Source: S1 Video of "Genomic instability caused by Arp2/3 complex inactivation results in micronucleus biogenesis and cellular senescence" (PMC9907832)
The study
The authors use mouse tail fibroblasts lacking p16Ink4a/Arf and carrying a floxed Arpc2 allele. 4-hydroxytamoxifen deletes Arpc2 (iKO), a core subunit of the actin-nucleating Arp2/3 complex; DMSO leaves it intact (Flox control). They ask how the complex affects the genome and the cell cycle.

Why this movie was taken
It is a control recording for comparison with iKO cells. It shows a DMSO-treated Flox cell transfected with the histone H2B-GFP, which marks chromatin (grey; brighter means more signal). It is a single panel of live widefield fluorescence, 20x objective, 35°C, filmed about 1-2 days after DMSO was added. Images were taken every 12 min; the file has 9 frames, of which about 7 look distinct, so some may be repeats. No clock or scale bar is evident in the frames seen. Cell borders, actin and microtubules are not labelled.

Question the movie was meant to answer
How does the chromatin of a control cell change in shape, position and number of separate bodies over the recording?

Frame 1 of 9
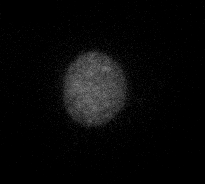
This fibroblast is in interphase, or at most on the threshold of mitosis: its H2B-GFP-labelled chromatin fills one smooth, oval nucleus, with dim, fairly even signal and no separate condensed chromosomes. H2B is a core histone, so the reporter follows DNA wherever it goes, and brightness rises as chromatin is packed more tightly. The few slightly brighter patches may be chromocentres, the clustered pericentromeric heterochromatin typical of mouse nuclei, though noise at this resolution makes that tentative. The sharp edge of the chromatin suggests an intact nuclear envelope, which is itself unlabelled, and no micronucleus or stray fragment lies beside it.

In a dividing cell, chromosomes condense, the envelope breaks down, a microtubule spindle aligns the sister chromatids and pulls them apart, and two nuclei re-form. Chromatids that lag or stay bridged can end up in micronuclei. Arp2/3 nucleates branched actin, which shapes the cell cortex and, in other cells, has been linked to spindle function and to DNA repair within nuclei. With Arpc2 intact here, and p16Ink4a/Arf loss removing a major brake on proliferation, this cell provides the baseline for judging whether losing Arp2/3 disturbs chromosome partitioning. One frame cannot separate G1 from G2 or show whether the cell will divide.

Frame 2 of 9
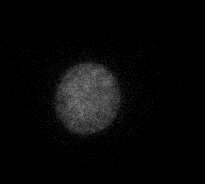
The cell is still in interphase, or no further than the earliest prophase: about 12 minutes on, its chromatin remains one smooth-edged body with diffuse H2B-GFP signal and no resolvable condensed chromosomes. The slight mottling is hardly stronger than before, so compaction, if it has begun, is below what this noisy signal can show.

The whole nucleus has shifted by roughly a sixth of its diameter and become a little rounder. In migrating fibroblasts, actomyosin and microtubule motors move the nucleus through linkers in its envelope, and cells entering mitosis often round up, which relaxes the flattening force on the nucleus. Either could apply here, but with no cell border or neighbour as a reference, stage drift could explain the shift, and the rounding is small enough to be a tilt or focus change. The chromatin is still a single body with no fragments beside it.

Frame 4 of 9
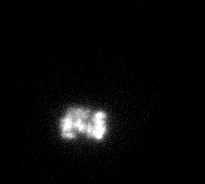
The cell has entered mitosis, passing through prophase on the way. At about 24 minutes its chromatin was still held in one smooth, rounded nucleus, but it had become coarsely granular and the nucleus about 9% smaller, as expected when chromosomes condense inside an envelope that is still intact. Within the next 12 minutes that nucleus collapsed into a compact, irregular mass covering about 40% of its area. Total H2B-GFP signal barely changed, so the brightening reports tighter packing of existing histone, which condensins and mitotic kinases normally drive, rather than new histone. The smooth outline is lost in this last step, so the unlabelled envelope probably broke down between 24 and 36 minutes, letting spindle microtubules reach the kinetochores. This makes mitotic rounding a likelier reason for the rounder nucleus in frame 2.

The cell is most likely in prometaphase. Two dense bars lie at opposite ends with dimmer chromatin between them, which fits chromosomes in an uneven ring around the young spindle; in human cells, chromosomes pass through such rosette and ring stages before they align [PMC5832872]. Early anaphase would need full alignment and cohesin cleavage within 12 minutes of an intact nucleus, so it is unlikely. Widefield blur stacks depths together, and no bridge can be claimed. No separate fragment is visible.

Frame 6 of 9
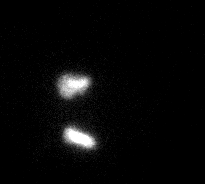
The cell has aligned its chromosomes on a metaphase plate and then separated them into two sets, now in late anaphase or telophase. At about 48 minutes all the visible chromatin formed one dense bar, about two and a half times longer than wide, as a plate looks edge-on when spindle forces balance the chromosomes at the equator. One end was slightly broader, so a few chromosomes may not yet have been fully tucked in. By about 60 minutes the plate had been replaced by two compact H2B-GFP bodies with a wide gap between them. Anaphase therefore began between 48 and 60 minutes, roughly 12-36 minutes after the nuclear outline was lost. Normally APC/C triggers separase to cut cohesin, then shortening kinetochore fibres and an elongating spindle pull the sister chromatids apart.

The sets lie along an axis about 75° from the plate's length, close to the right angle expected of a spindle running across it. A single plate after frame 4 settles that the earlier two-barred mass was prometaphase, not an anaphase under way.

No bridge, lagging chromosome or stray fragment is visible in the gap, although a thin thread could be too faint to detect. One set is a tight bar, probably seen edge-on; the other is broader and dimmer, through tilt, defocus or earlier decondensation. Their summed H2B-GFP signals are nearly equal, and although the bar is saturated, the difference in shape is not evidence of unequal DNA. Cytokinesis cannot be judged with the cortex unlabelled.

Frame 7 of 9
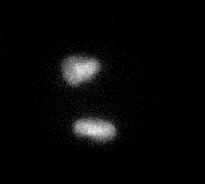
The cell is leaving mitosis: both daughter chromatin sets are decondensing, which fits late telophase. Over about 12 minutes, each H2B-GFP body has grown while its signal has dimmed, and the tight bar has become a wider, smooth-edged oval with roughly half as much area again. The same histone now fills more space, so focus or bleaching alone is an unlikely explanation. As Cdk1 activity falls, phosphatases normally reverse the mitotic packing, membrane and lamins enclose the chromatin, and nuclear import swells it. The smooth outlines fit reforming envelopes, though none is labelled.

The sets are also about 15% farther apart, probably through late spindle elongation or the daughters moving apart as they respread. Both shifted the same way as well, which could be stage drift.

The two bodies now look more alike in brightness, which supports orientation or timing, rather than unequal DNA, as the cause of their earlier difference. The gap still shows no bridge or micronucleus, within the limits of this signal.

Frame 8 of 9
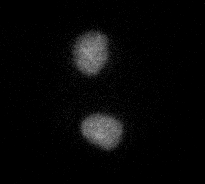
The two daughter nuclei are passing from telophase into early G1: in about 12 minutes each chromatin body has grown by roughly half in area, while its H2B-GFP signal has dimmed and become nearly even. The dense core of one set and the tight bar of the other have both become smooth ovals, as expected when chromatin keeps loosening inside resealed envelopes swollen by nuclear import. Flattening of the nuclei as the daughters respread probably adds to the larger area.

The nuclei are nearly 30% farther apart, with one moving outward much more than the other on top of a shared sideways shift. This late, daughters crawling apart is more likely than spindle elongation. Arp2/3-built lamellipodia could contribute, but other mouse fibroblasts that lose Arp3, and with it their lamellipodia, still spread and crawl using filopodia [PMC7882613], so respreading need not depend on the complex. No cell edge is labelled here.

The two nuclei carry summed H2B-GFP signals within about 3% of each other, which fits a roughly equal chromatin split, although differences smaller than that would be missed. No bridge or micronucleus is visible between or beside them.

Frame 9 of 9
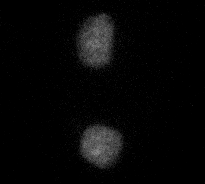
The two daughters are settling into early G1 as separate nuclei. Over about 12 minutes, their chromatin spreads by only about a fifth in area, against about half in the previous interval, so expansion is slowing. The H2B-GFP signal dims again, perhaps slightly more than spreading alone explains, so bleaching or focus may contribute. One nucleus keeps a brighter patch, possibly clustered chromocentres.

The nuclei are again about 30% farther apart, and this time both move outward by similar amounts. Stage drift cannot produce opposite movements, which strengthens the case for daughters crawling apart. One nucleus has lengthened along the separation axis and narrowed at its outer end, probably under pulling by its cytoskeleton, though its edge remains unlabelled.

Across the movie, this control cell turns one nucleus into two of similar size, with no visible micronucleus or bridge. Widely spaced frames could have missed a brief lagging chromosome, and completed cytokinesis is inferred, not seen.

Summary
This fibroblast passed from late interphase through every main stage of mitosis to two early-G1 nuclei. H2B-GFP travels with the DNA, so its brightness mainly reports packing. All nine frames differ, so at the stated 12 min per frame the recording spans 96 min. At 0-12 min the chromatin was diffuse in one smooth nucleus. By 24 min it was granular but still enclosed by a smooth outline, in prophase. By 36 min it had collapsed into a compact, irregular mass, in prometaphase, and by 48 min it formed a single metaphase plate. By 60 min the spindle, unlabelled here, had presumably pulled sister chromatids into two dense sets. From 72 to 96 min these sets decondensed into smooth, dim ovals, probably inside re-formed envelopes, and moved apart with increasing speed.

In general, condensins pack chromosomes for transport, APC/C triggers cohesin cleavage, and falling Cdk1 activity lets chromatin reopen for G1. Arp2/3 is present in this control, but the movie does not show what it does. Envelope breakdown and cytokinesis are inferred.

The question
The control cell's chromatin goes from one smooth oval (frames 1-3, condensing in frame 3) to one condensed mass (frame 4), one straight plate (frame 5), two compact sets (frame 6) and two rounded daughter nuclei of similar size (frames 7-9). The sets separate roughly across the plate, then move farther apart. No micronucleus or persistent bridge appears in any frame.

The movie answers clearly for number and overall shape, and partly for partitioning fidelity: the daughters' summed H2B signals agree within about 3%, but brief lagging chromosomes, thin threads and smaller inequalities could escape sparse widefield imaging. Drift also limits the absolute positions. One control cell cannot show what Arp2/3 contributes.

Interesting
1. The daughter nuclei separate faster after mitosis than during its close: centre spacing rises about 15%, then 28% and 33% per interval, while one nucleus elongates along the axis. Daughters may be crawling apart. The separation is certain, the cause moderately so. Arp2/3 need not be the driver: fibroblasts without Arp3 still spread and crawl [PMC7882613], and nuclei in a companion iKO movie also move apart. A membrane or actin marker in Flox and iKO cells would test this.

2. Alignment and separation are quick: anaphase begins only about 12-36 min after the nuclear outline is lost, and the plate is caught in a single frame. In other cells, inhibiting Arp2/3 disturbs chromosome congression [PMC6520610], so this interval is a useful one to compare with iKO cells. The order is certain, the duration coarse. Imaging every minute with tubulin and centromere markers would time it properly.

3. The sister sets differ in shape and brightness in frame 6 but nearly match by frame 8, while their summed signals stay nearly equal. Tilt or focus is the likeliest cause; asynchronous decondensation is possible, with low confidence. Confocal stacks measuring integrated H2B signal and volume, plus a lamin or nuclear-import reporter, would separate these.

